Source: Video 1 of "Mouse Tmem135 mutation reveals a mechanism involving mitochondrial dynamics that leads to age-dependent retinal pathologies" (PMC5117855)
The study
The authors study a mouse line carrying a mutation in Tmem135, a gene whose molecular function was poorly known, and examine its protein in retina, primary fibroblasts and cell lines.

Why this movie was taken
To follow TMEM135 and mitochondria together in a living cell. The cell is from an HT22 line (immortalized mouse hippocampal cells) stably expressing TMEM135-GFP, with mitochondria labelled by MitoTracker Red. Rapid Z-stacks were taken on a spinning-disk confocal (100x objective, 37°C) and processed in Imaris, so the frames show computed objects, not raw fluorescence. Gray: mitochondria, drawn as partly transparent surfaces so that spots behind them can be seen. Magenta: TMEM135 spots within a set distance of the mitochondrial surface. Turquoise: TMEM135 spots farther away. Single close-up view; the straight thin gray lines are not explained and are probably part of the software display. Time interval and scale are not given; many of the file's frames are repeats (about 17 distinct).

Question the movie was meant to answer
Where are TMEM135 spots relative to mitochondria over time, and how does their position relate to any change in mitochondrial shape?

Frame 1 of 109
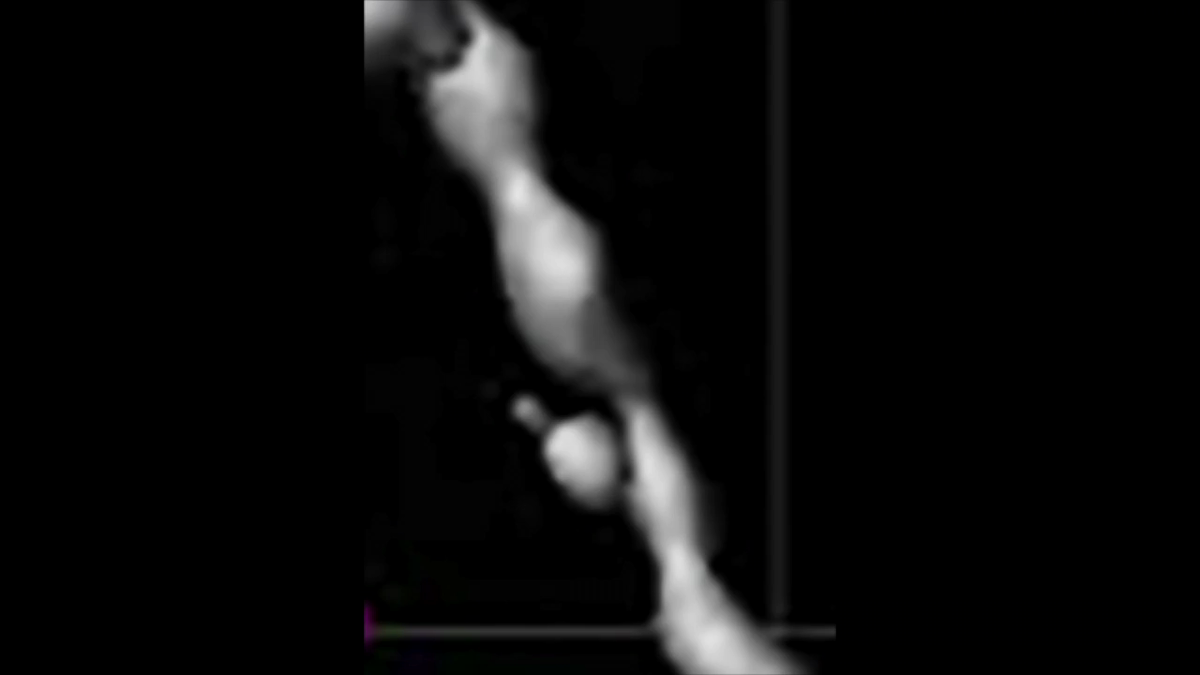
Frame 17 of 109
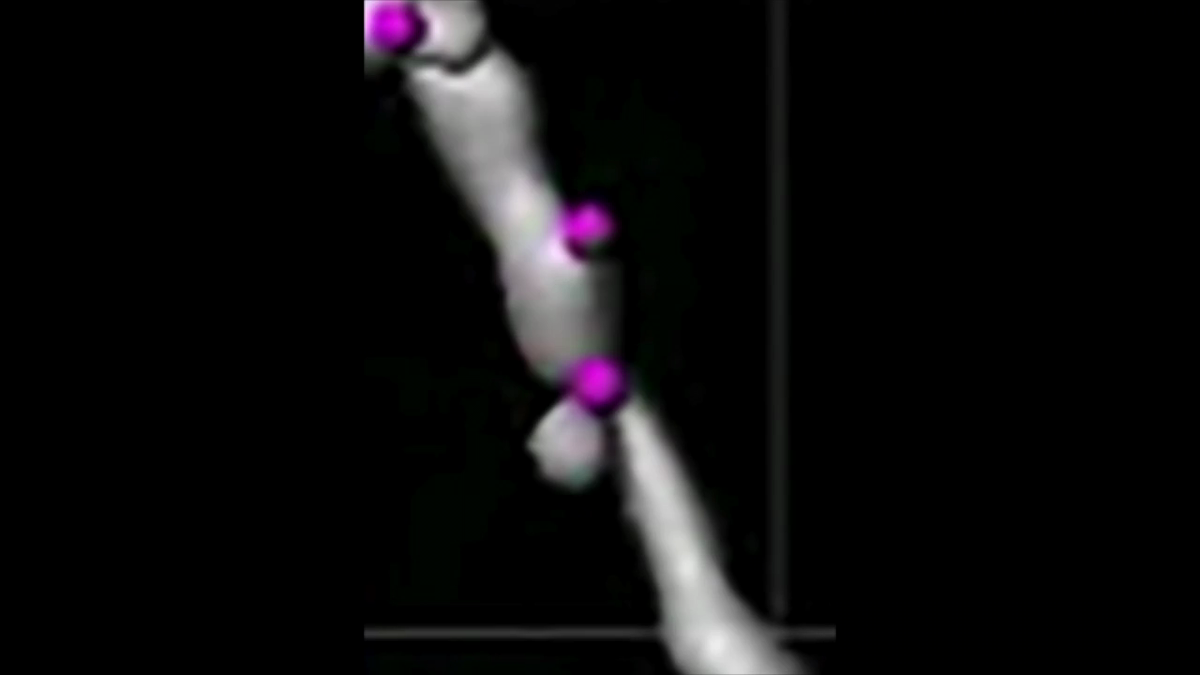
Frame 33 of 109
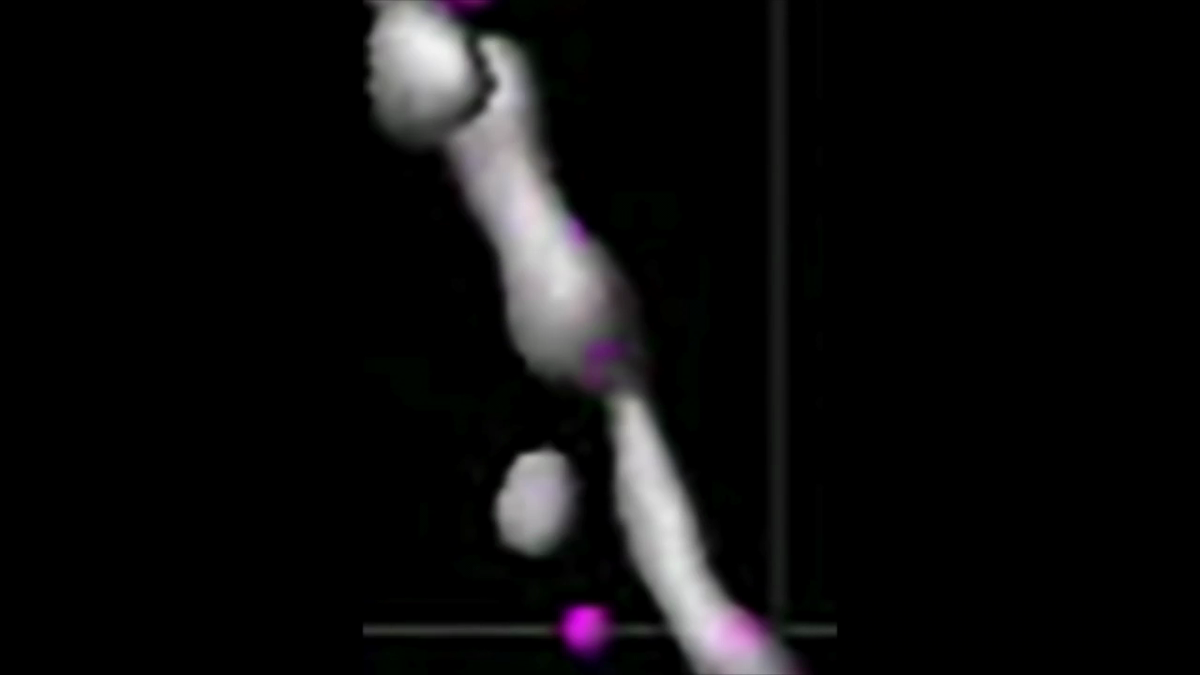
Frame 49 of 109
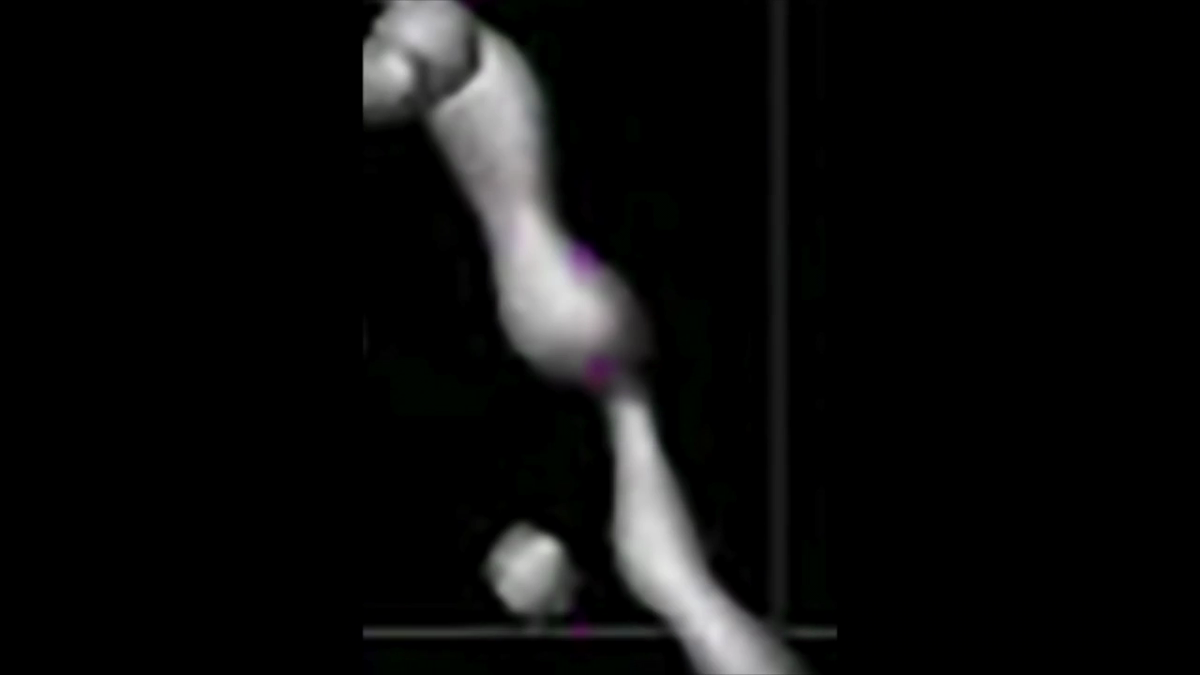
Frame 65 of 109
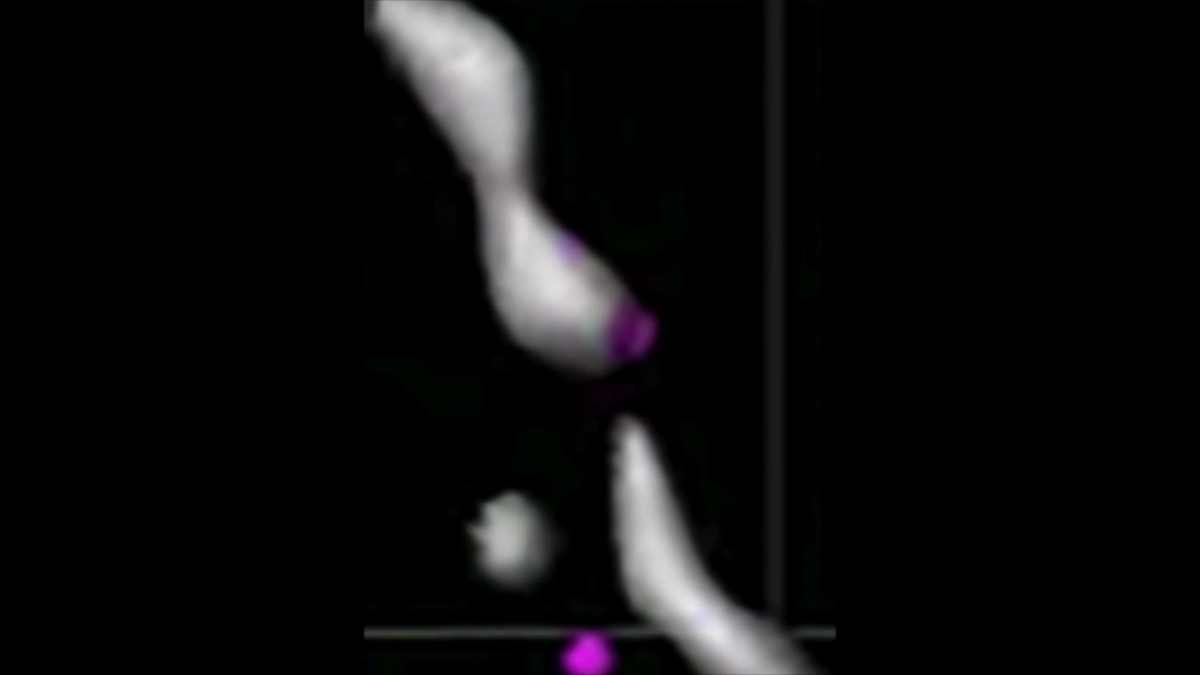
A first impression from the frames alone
TMEM135 reaches a waist that already exists, stays, and the tubule then separates there. Seen: the junction is narrow with no TMEM135 spot at frame 1. A mitochondrion-near spot lies on it in the states at frames 17, 33 and 49. The two sides are apart at frame 65 and farther apart at 80 and 95. Established: in mammalian cells Drp1 cuts pre-narrowed tubules, and ER tubules can do the narrowing. Inference: TMEM135 could act after the first narrowing, for example by stabilising or licensing the scission machinery, instead of starting the constriction. This is one event with coarse sampling, and frame 1 could hold protein below the spot threshold.

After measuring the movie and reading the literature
Protein spot at a mitochondrion's future break point
In one rendered event (1 of 1), a TMEM135 spot is detected beside an already narrow part of a mitochondrion at 2 seconds and the mitochondrion appears split there at 8 seconds; the paper already shows this, and whether the protein really arrives after the narrowing cannot be told.

Three tests would be needed to say that TMEM135 arrives after a waist and helps to cut it. Raw GFP at this neck at 0 s cannot be measured, because the movie holds only computed objects. DRP1 or ER timing at a neck was not imaged live in these files. A repeat over many divisions could be tried in Video 2, and it did not show the association.

What is seen is one event. The movie has seven states, printed as 0 to 12 s in Fig. 5L. At 0 s the junction is narrow and free of magenta. At 2, 4 and 6 s a spot is centred 25-35 pixels from the neck. At 8 s the tubule is in two pieces, a spot lies on the upper tip, and the gap then widens.

The order is weaker than the association. One spot-free state precedes one in which three spots switch on together, as a change in focus or detection could do. Neck grey falls from 62 to 60 to 40 over 0, 4 and 6 s, so narrowing probably continued after the spot appeared, although shading confounds this. Random placement of two or three spots would put one within 35-50 pixels 10-30% of the time. I withdraw one argument: the persistent shoulder spot is 43-87 pixels from the other, much wider waist, so it is not a matched control.

In Video 2, one fibroblast, a GFP punctum was within 0.42 micrometres around the break in 1 of 14 clearer breaks (14.8% expected at random positions) and 5 of 44 automatic candidates (9.9%). Selection was not fully blind and dim puncta are missed. A small excess after the break in the full set, 14 of 44 within 8 pixels against 24.4%, leans towards late arrival but is not significant, and the clearer subset lacks it. This neither supports a rule nor excludes a minority role.

The source paper already reports TMEM135 at constrictions where mitochondria later divide, citing this movie, and suggests a role in DRP1 activation. Later work adds AKAP1, PKA-dependent DRP1 phosphorylation and DRP1 retention. Late arrival at preconstricted necks is known for DRP1 and lysosomes. What is left is an order of events in 1 of 1 division, with cause untested. I rate it as the paper's own finding, with an ordering that cannot be told from these data.

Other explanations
1. Chance neighbour as the whole explanation (about 22%). FOR: 2-3 spots placed at random on the outline put at least one within 35 px of the neck 10-16% of the time and within 50 px 17-30%; the clip is a chosen example; Video 2 shows no enrichment. AGAINST: it stays for three states and a spot is on the new tip.
2. True late recruitment (about 8%). FOR: loss of Tmem135 elongates and overexpression fragments mitochondria; TMEM135 binds AKAP1 and promotes PKA-dependent DRP1 phosphorylation and retention; after-break excess in the full Video 2 set is in this direction but not significant (14 of 44 against 24.4%, p 0.15). AGAINST: one event; neck probably still thinning; the excess is absent in the clearer subset (4 of 14 against 32.4%).
3. Not a scission: neck falling below the surface threshold, or touching mitochondria parting (about 5%). FOR: gradual dimming. AGAINST: the gap lasts and widens through three states.

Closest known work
NEAREST: PMC5117855 (source, passages opened): same event, same association, same suggestion of acting through DRP1. What is left: the stated order, waist first and TMEM135 second, seen in 1 of 1 event.
PMC10541902 (passages opened): TMEM135 moves to mitochondria, binds AKAP1, promotes PKA-dependent DRP1 phosphorylation and retention; same role, no neck-level timing in the passages read.
PMC10993500 (passages opened): review of the same fission-factor model.
PMC8429648 (passages opened): ER, then DRP1, then lysosomes, then Golgi vesicles; same ordering logic, 73 counted divisions, different component.
PMC13364638 (passages opened): DRP1 stalls at preconstricted sites and diameter keeps falling; different protein.
PMC10095118, PMC10887169 (search results only): Golgi vesicles in division.

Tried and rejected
1. Magenta at 4-6 s as codec ghost: rejected as main cause (same tint in separately printed Fig. 5L; position shifts). Faint gap smear at 8-10 s: probable residue.
2. Shoulder spot as counterexample: withdrawn.
3. First Video 2 test on unmasked green (16-24% of events against 31-33% of controls before the break): discarded, red leaks into green.
4. Curated Video 2 set: 14 clearer breaks picked from red-only pictures, but I had already seen the colour montage, so it was not truly blind. Before/at break: 1 of 14 within 6 px (14.8% random), 2 of 14 within 8 px (25.8%), 4 of 14 within 10 px (39.4%). Adding ambiguous event 3: 2 of 15 (14.3%). Upper 95% bound for 1 of 14 is 34%.
5. Measurements leaning towards late arrival, none significant: all candidates after the break, 9 of 44 within 6 px (15.3% random, p 0.21) and 14 of 44 within 8 px (24.4%, p 0.15).
6. Power: detection thresholds 10, 15, 22, 30 gave events 18.2, 6.8, 2.3, 2.3% against 17.7, 8.7, 4.1, 2.6%; added puncta were recovered in 32, 82, 98, 100% at amplitudes 40, 60, 80, 120, so dim puncta are missed.

